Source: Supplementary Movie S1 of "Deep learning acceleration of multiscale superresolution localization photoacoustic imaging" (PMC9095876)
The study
The authors work on localization photoacoustic imaging, in which many raw frames are superimposed to form one superresolution image of blood vessels. They train deep neural networks to produce dense images from sparse ones built with few frames, and compare the two.

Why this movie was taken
It shows how sparse, network-generated and dense images are formed by label-free optical-resolution photoacoustic microscopy. The sample is the ear of a living, anaesthetised Balb/c mouse; no dye is used. Pulsed 532 nm light is absorbed by red blood cells, which are the localized targets. Colour (black, red, yellow) represents photoacoustic amplitude; the view is probably a maximum amplitude projection of a volume. Two panels show the same field. Left: labelled "Input image" (sparse, up to 5 frames), later "Network output". Right: "Dense localization-based image", up to 60 frames. Frames are added cumulatively, 0.5 s each; printed imaging time runs to 2.5 s (left) and 30 s (right). Scale bar 100 µm.

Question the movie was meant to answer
How does a network output made from 5 frames compare with the image accumulated from 60 frames?

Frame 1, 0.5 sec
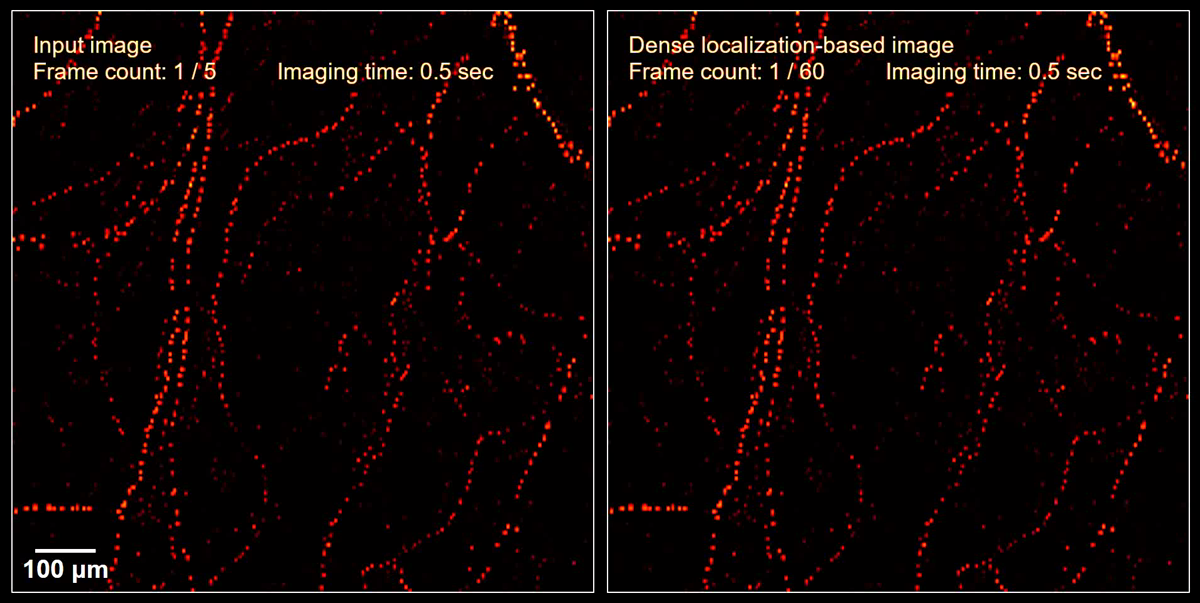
The mouse ear is a thin skin flap fed by arterioles, which branch into capillaries that drain into venules. Red blood cells carry oxygen through this network, packed with haemoglobin, which absorbs the 532 nm pulses, warms and expands, and emits ultrasound. Plasma and vessel walls absorb little, so the cells themselves trace the channels they travel in. Near 532 nm, oxygenated and deoxygenated haemoglobin absorb almost equally, so amplitude mainly reflects how much haemoglobin is in focus, not oxygenation.

At 0.5 s the blood has been sampled only once, and both panels hold the same single frame. Absorbers line up as beaded chains along branching paths, including two long vessels running side by side, perhaps an arteriole and venule pair. The strongest signal comes from a corner vessel that is probably wider or better focused. Fainter scattered points between the chains may be cells in capillaries, or noise. The gaps need not mean stopped flow or empty vessels: they are positions where no absorber was localized. One frame cannot show flow direction or speed.

As circulation brings new cells through, each frame should fill more of the lumen. The test is whether a network can infer from five samplings the vessels that sixty reveal.

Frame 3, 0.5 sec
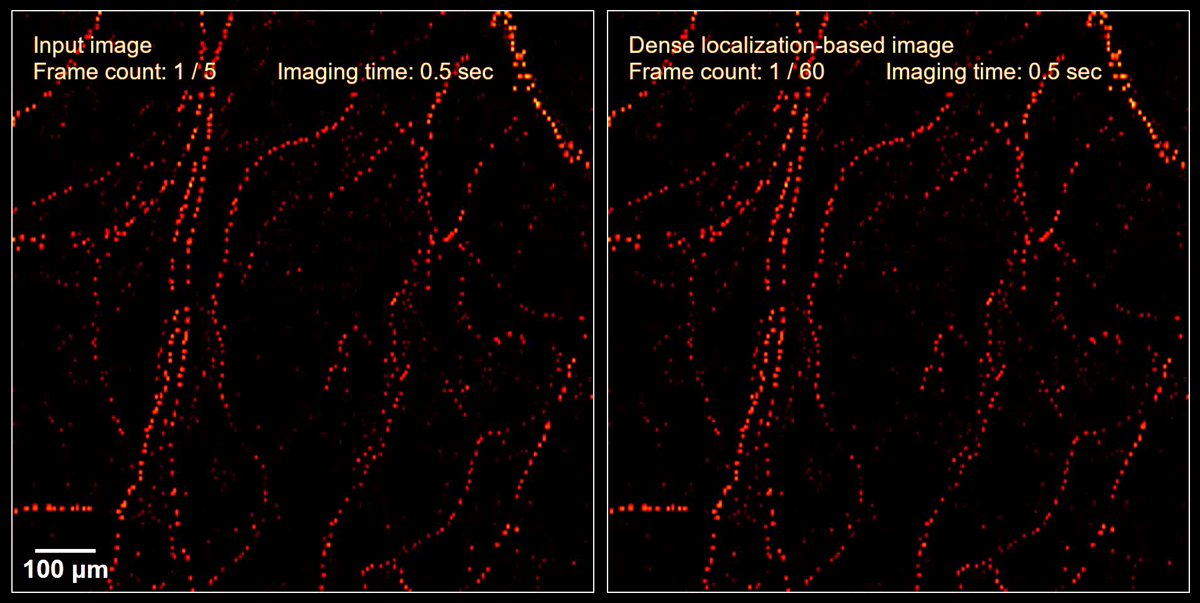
The circulation has not been sampled again: the printed time is still 0.5 s, the count is still one frame in both panels, and every localized absorber along the beaded vessels keeps its place. This stillness is the same sampling held on screen, so it says nothing about whether the blood is moving or stalled.

In another photoacoustic study of anaesthetised Balb/c mice, red blood cells in ear capillaries moved at about 0.13 mm/s, and flow in arteries and veins is given as several mm/s (PMC6868204). In half a second, a capillary cell at that speed would travel about 65 µm, well over half the scale bar and several bead spacings, and a cell in a large vessel would probably cross the whole field. The next true sampling should therefore catch largely different cells in the same channels, which is what would begin to close the gaps in the paired vessels.

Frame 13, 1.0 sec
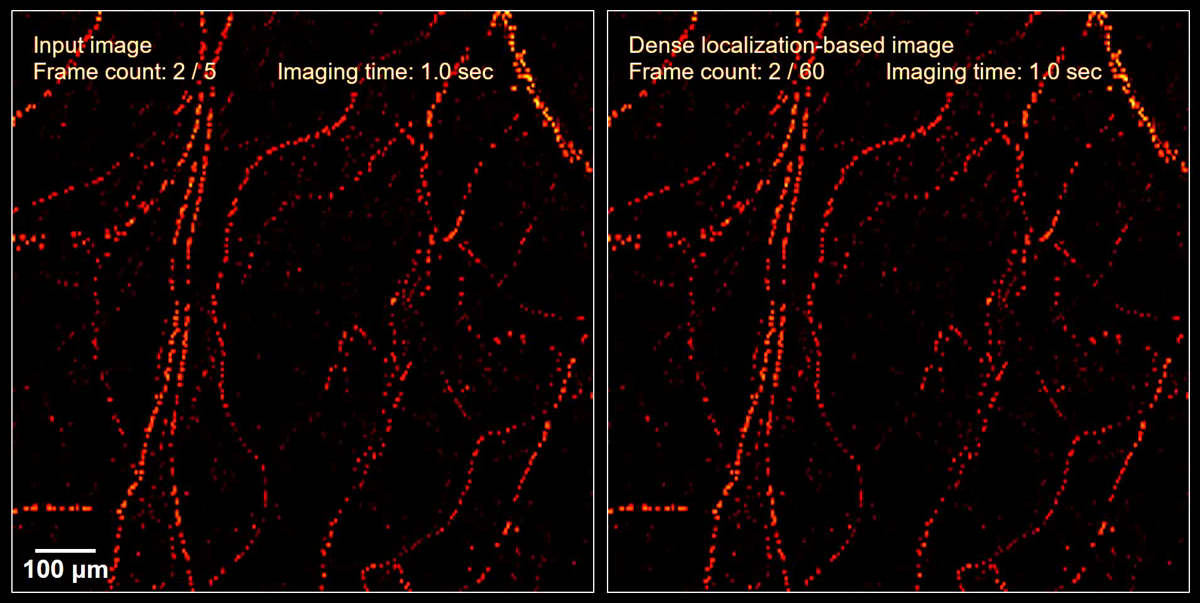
Red blood cells are localized at new places in the same channels in the second sampling. The paired vessels tighten from beads toward lines, the long winding vessel beside them becomes easier to follow, and the bright corner vessel fills across its width as well as along its length, as expected if cells take several paths through a wider lumen.

Over half of the new absorbers lie within about 7 µm of an earlier one, and positions fall on a regular grid of about 5 by 4 µm. A capillary cell moving at 0.13 mm/s (PMC6868204) would have gone about 65 µm, so these short steps are not cells followed along the vessel. Flow probably replaced the cells, but small changes in where a peak falls on the grid could also contribute, and bead spacing should not be read as cell spacing. Earlier points persist because the map is cumulative.

Below the corner vessel, a few isolated absorbers now join into a short oblique line, so at least some of the faint points noted earlier probably belong to capillaries rather than noise. Gaps remain, including one in the side branch approaching the paired vessels. Speed and direction stay unknown. The panels still hold the same two frames.

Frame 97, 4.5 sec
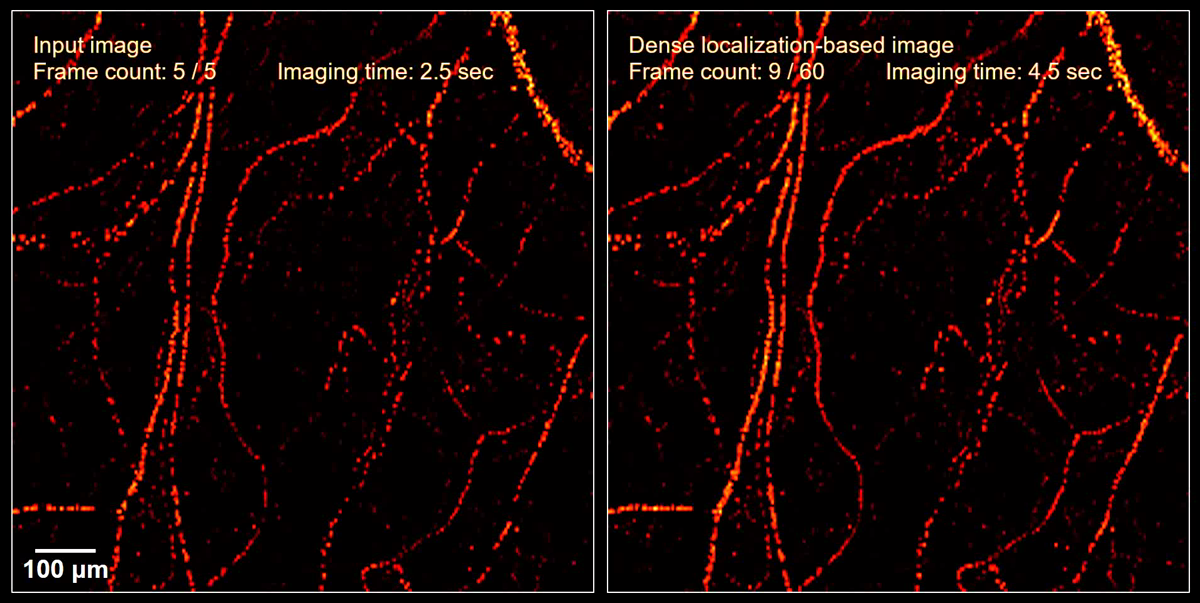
Red blood cells now trace some vessels much more completely than others. Over seven more samplings, the long winding vessel beside the pair goes from a string of beads to an almost unbroken thin line, with its upper bend closing early. The paired vessels become nearly continuous and brighter, and the corner vessel fills further across its width. A steady supply of detectable cells through these channels would explain this.

The central hairpin loop and the fine strands near it stay beaded, and the hairpin's arch gains almost no new positions. In other work, capillaries carry sparser, intermittent, single-file cells, so low traffic is plausible here; slow or briefly stalled cells, or poor focus, would look similar, because a cumulative map cannot tell a returning cell from a stationary one.

The input stopped at five samplings (2.5 s), so its more broken winding vessel reflects less sampling, not different perfusion. No network output is shown yet.

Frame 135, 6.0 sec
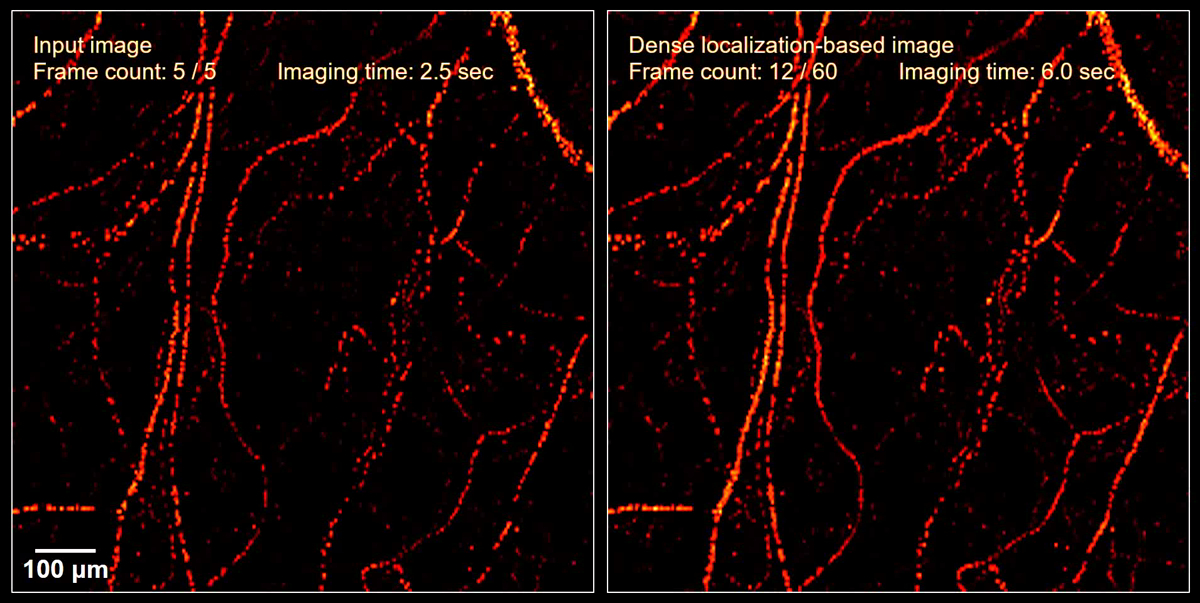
Red blood cells are still localized mainly in the well-supplied channels, and three more samplings add little new anatomy. The winding vessel, already nearly closed, brightens slightly along its upper bend without becoming wider. The paired vessels gain a little, and the oblique vessel near the lower side edge becomes more continuous. As a lumen fills, new cells increasingly land where earlier ones were localized, so they probably reinforce a path rather than extend it.

The central hairpin loop, the fine strands beside it and the curved branch above them remain beaded. Filling depends on how many detectable cells occupy a segment at each sampling, so a fast capillary carrying few cells could fill slowly. Sparse cells, slow or stalled cells and weak focus all remain possible.

The input is unchanged at 2.5 s, and the network output has not yet appeared.

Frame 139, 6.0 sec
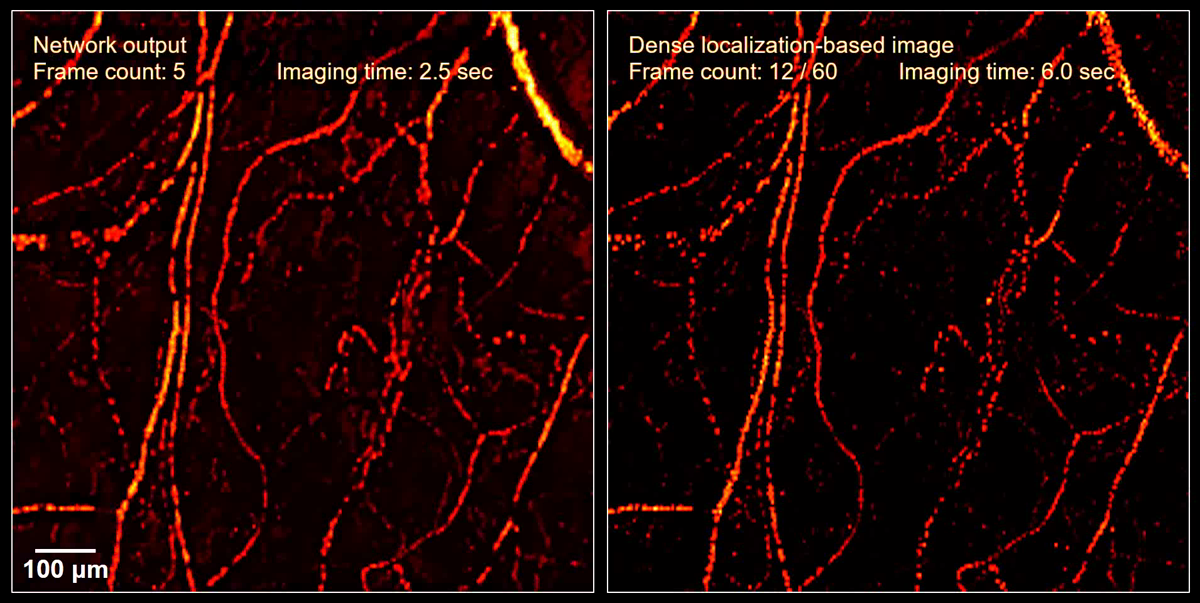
No new red blood cells have been sampled: the dense image stays at 12 frames, and the left panel now shows the network's reading of the same 2.5 s of blood. Its added continuity is therefore inferred anatomy, not extra flow.

The inference suits the tissue, since cells confined to a tube should lie along one unbroken path. The corner vessel becomes a solid band, the winding vessel closes, and the arch of the hairpin loop and the curved branch join into short segments. Where the curved branch meets the beaded vertical vessel, the network draws a small triangle that is only partly beaded in the dense image. The twelve-frame image supports the winding vessel's course.

Elsewhere the reading is less secure. Points below the winding vessel's upper bend become a small loop with an open upper side: one side is the curved branch, and the other is a thin limb running up toward the winding vessel. The twelve-frame image already has a beaded row along this limb, so a capillary link is plausible. The fine strands partly merge, so separate capillaries may be blurred together. Short breaks in the paired vessels are probably not interrupted flow, because the dense image already has absorbers along those stretches. Faint haze between vessels is probably not blood.

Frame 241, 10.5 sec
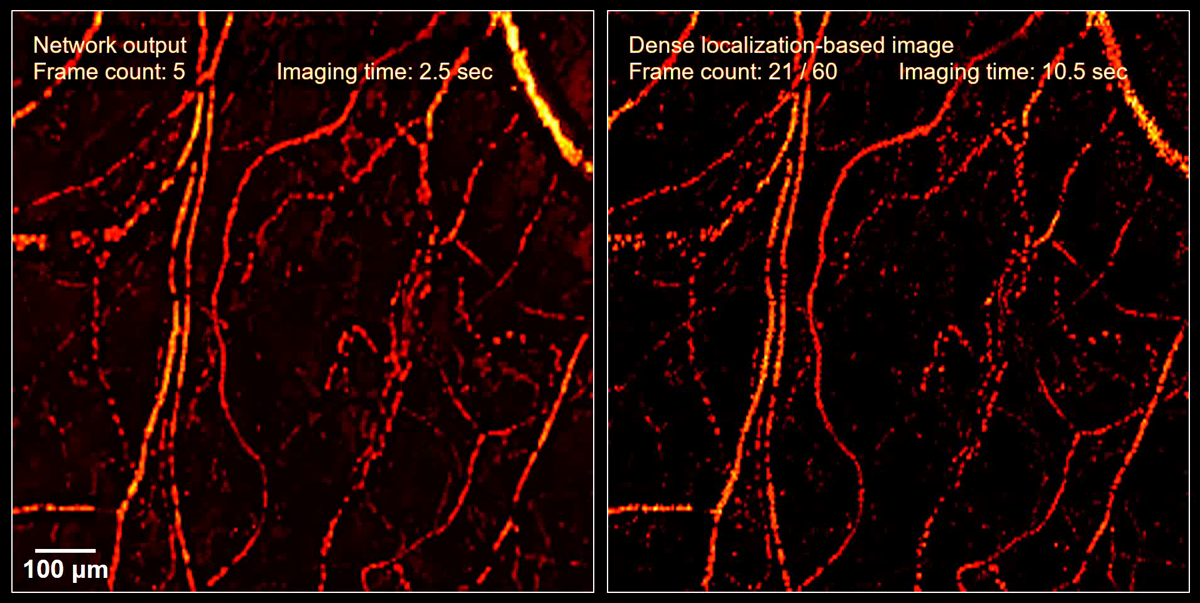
Red blood cells keep passing through the network, but nine more samplings mostly retrace known channels. The winding vessel and the pair fill out slightly, and the corner vessel gains absorbers across its width. The side branch joining the pair becomes brighter and more continuous, so its early gap was probably missed cells rather than absent blood.

The curved branch gains a few links toward its upper end, and the hairpin's arch tightens slightly, which lends modest support to the network's paths there. The fine strands still run as separate beaded rows, strengthening the suspicion that the network merges neighbouring capillaries. The thin limb of the network's small loop remains a beaded row in the dense image, and its upper side is only scattered points.

Many capillary gaps persist through 4.5 s of further blood sampling. Sparse or slow cells could explain this, but if cells pass freely, some regular beading may come from how positions are localized. The network output is unchanged and still represents 2.5 s of blood.

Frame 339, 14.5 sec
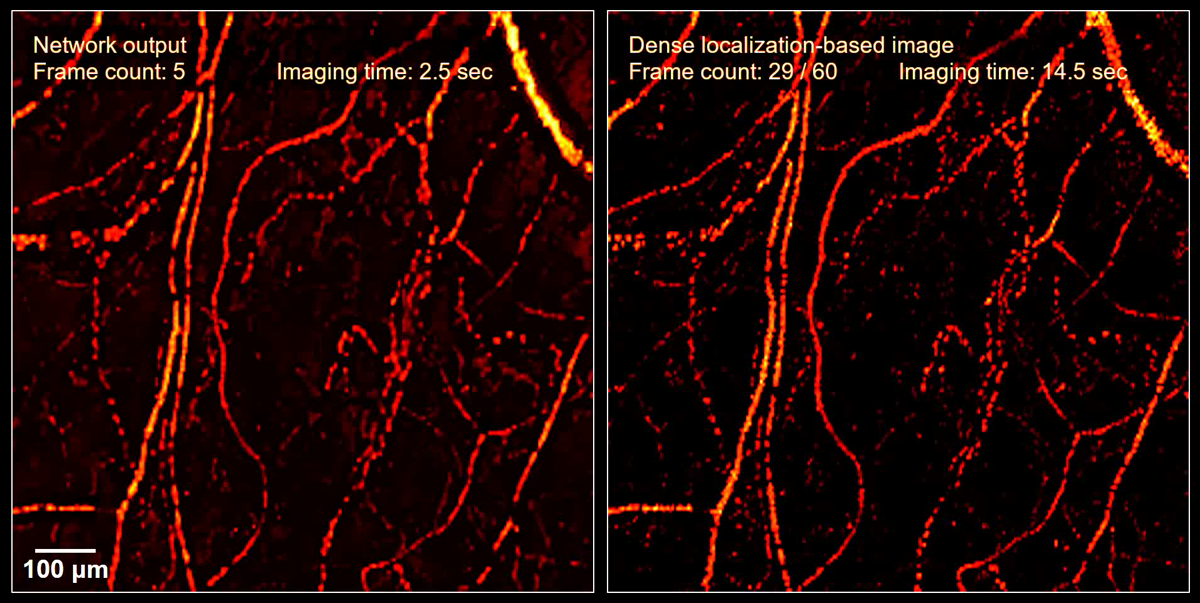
Red blood cells continue to replenish the larger vessels, but eight more samplings add detail mostly by retracing known paths. The winding vessel becomes slightly smoother, and the paired vessels lose a few of their remaining breaks. One vessel of the pair now carries cells across a short stretch that the network left empty, so that break was missed sampling rather than absent blood.

The newer information comes from small branches. Where the curved branch meets the beaded vertical vessel, points fill in more of the small triangular connection that the network had already drawn. It could be a capillary junction or vessels crossing at different depths, which a projection cannot separate. A faint beaded row between the pair and the winding vessel also becomes easier to follow, possibly a sparsely supplied link.

The hairpin and fine strands keep most of their beads and gaps, so neither sparse traffic nor a localization effect is ruled out. The thin limb of the network's small loop is now an almost continuous trail of cells between the curved branch and the winding vessel, so that part of the inference gains support; the loop's upper side does not close. The network output has not changed.

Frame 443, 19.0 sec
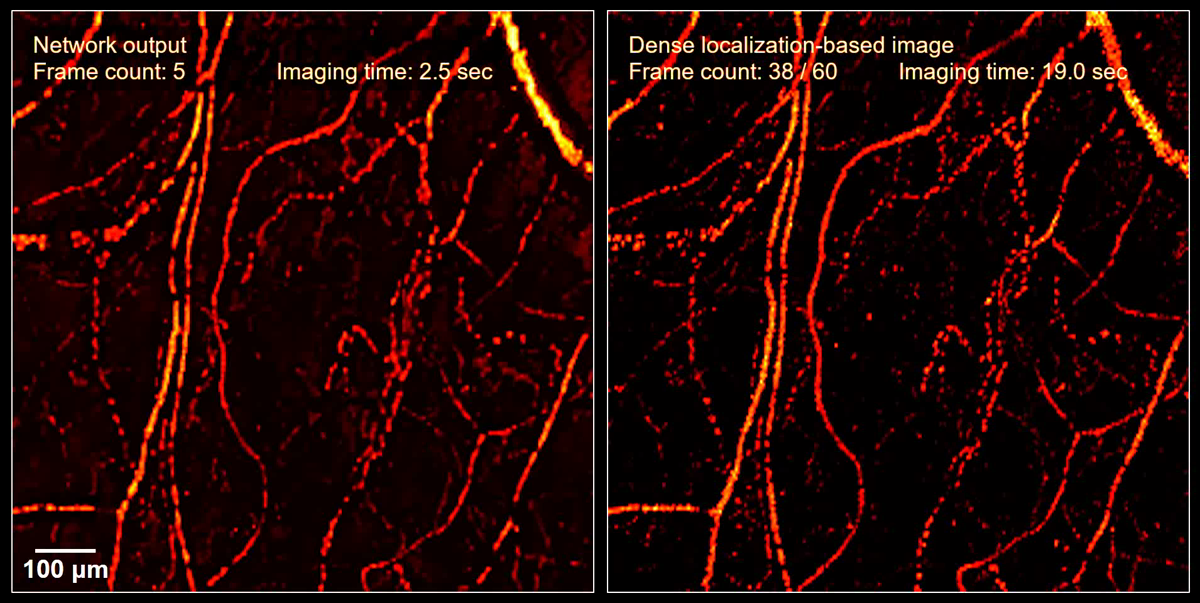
Circulating red blood cells now complete a slower-filling capillary. The oblique vessel below the corner vessel, still in separate pieces at 14.5 s, becomes a nearly continuous thin line, and it meets another fine vessel at an X-shaped crossing. This could be a junction or two vessels at different depths. The side vessel approaching the lower part of the pair also extends almost to the junction, so blood probably passes between them.

The larger vessels gain only slight smoothness. The second vessel of the pair fills a stretch that the network left empty, so that break was also missed sampling. The hairpin's arch closes a little further while its limbs stay beaded, which favours the network's continuous arch, inferred from 2.5 s of blood. The small triangular connection thickens on its lower sides, so repeated passage of cells there is more likely than chance points.

The pair stays sharp and separate after 19 s of accumulation, so the tissue probably moved little, or its motion was corrected. Brief constriction would be hidden, because earlier points remain in the map.

The fine strands remain distinct rows. Isolated new points between vessels could be cells in a rarely sampled capillary or false localizations; only repeated points along a line would separate these.

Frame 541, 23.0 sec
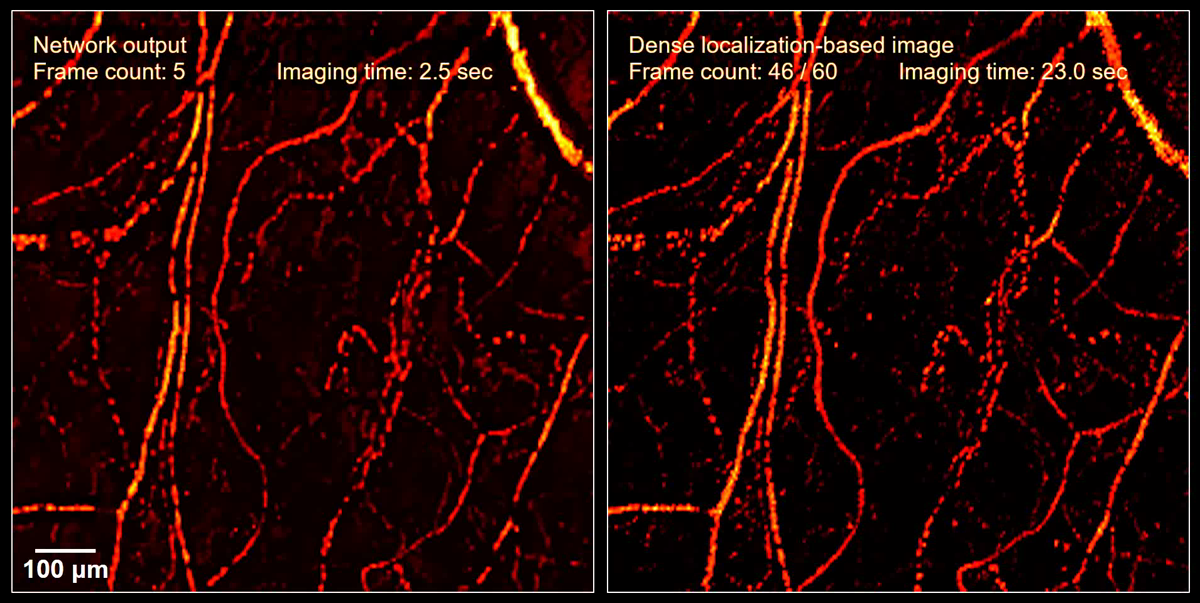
Red blood cells presumably keep flowing, but eight more samplings add little beyond slight infilling. The winding vessel, the pair and the small triangular connection keep their courses, so the large vessels are close to fully mapped. The oblique capillary below the corner vessel still gains points and is now almost unbroken through its crossing.

The stability of the beading is informative. The hairpin's limbs and the beaded vertical vessel keep nearly the same spots and gaps over these 4 s. If cells moved freely and were detected anywhere along a capillary, new ones should land in those gaps even when traffic is sparse. Preferred localization positions probably contribute, since absorbers fall on a regular grid, but the winding vessel and the oblique capillary filled on that same grid. Slow cells or uneven focus therefore remain possible in the hairpin.

Both paired vessels keep a small break at the same level. Two vessels losing blood at one matching point is unlikely, so this is probably a local scan or alignment effect rather than a constriction; the winding vessel beside them is unbroken there, so a whole scan line was not lost.

The network's output is unchanged.

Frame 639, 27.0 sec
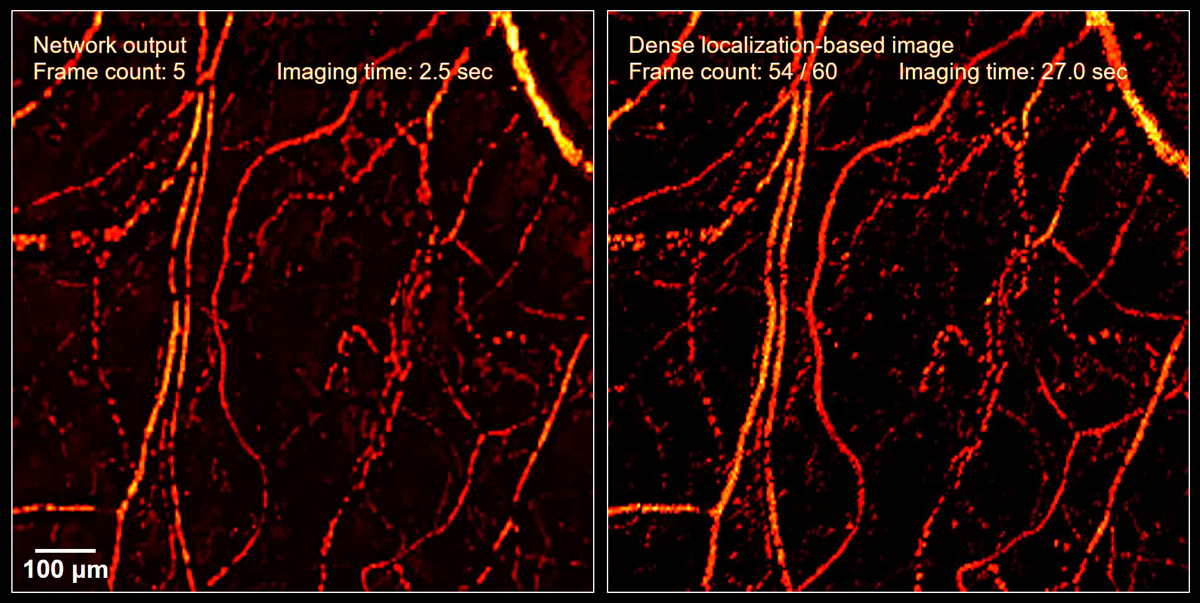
Red blood cells are increasingly localized along the edges of known vessels in these eight samplings. The winding vessel's lower bend and the pair become slightly wider, and most of the new edge signal falls on the same side of all three. A shared sideways shift of a few micrometres in the tissue or its alignment explains this better than vessels dilating together, which should add signal on both sides.

One small path also clears: the fine link beyond the X-shaped crossing gains points, so cells now mark most of a route between the crossing and the side vessel. The network, given 2.5 s of cells, leaves this stretch open. The hairpin's limbs stay beaded.

The side vessel meeting the lower part of the pair tests the network too. In the dense image, cells trace it almost to the junction, leaving only a narrow gap, whereas the network gives only a faint trace there. Blood probably crosses, so the network can miss continuity as well as infer it. The winding vessel's lower bend shows the same: a smooth path in the dense image, still thin and partly beaded in the output.

The corner vessel stays grainy but brightens slightly. Earlier points neither fade nor grow steadily, so the map is probably not a simple sum or average, and brightness should not be read as cell count.

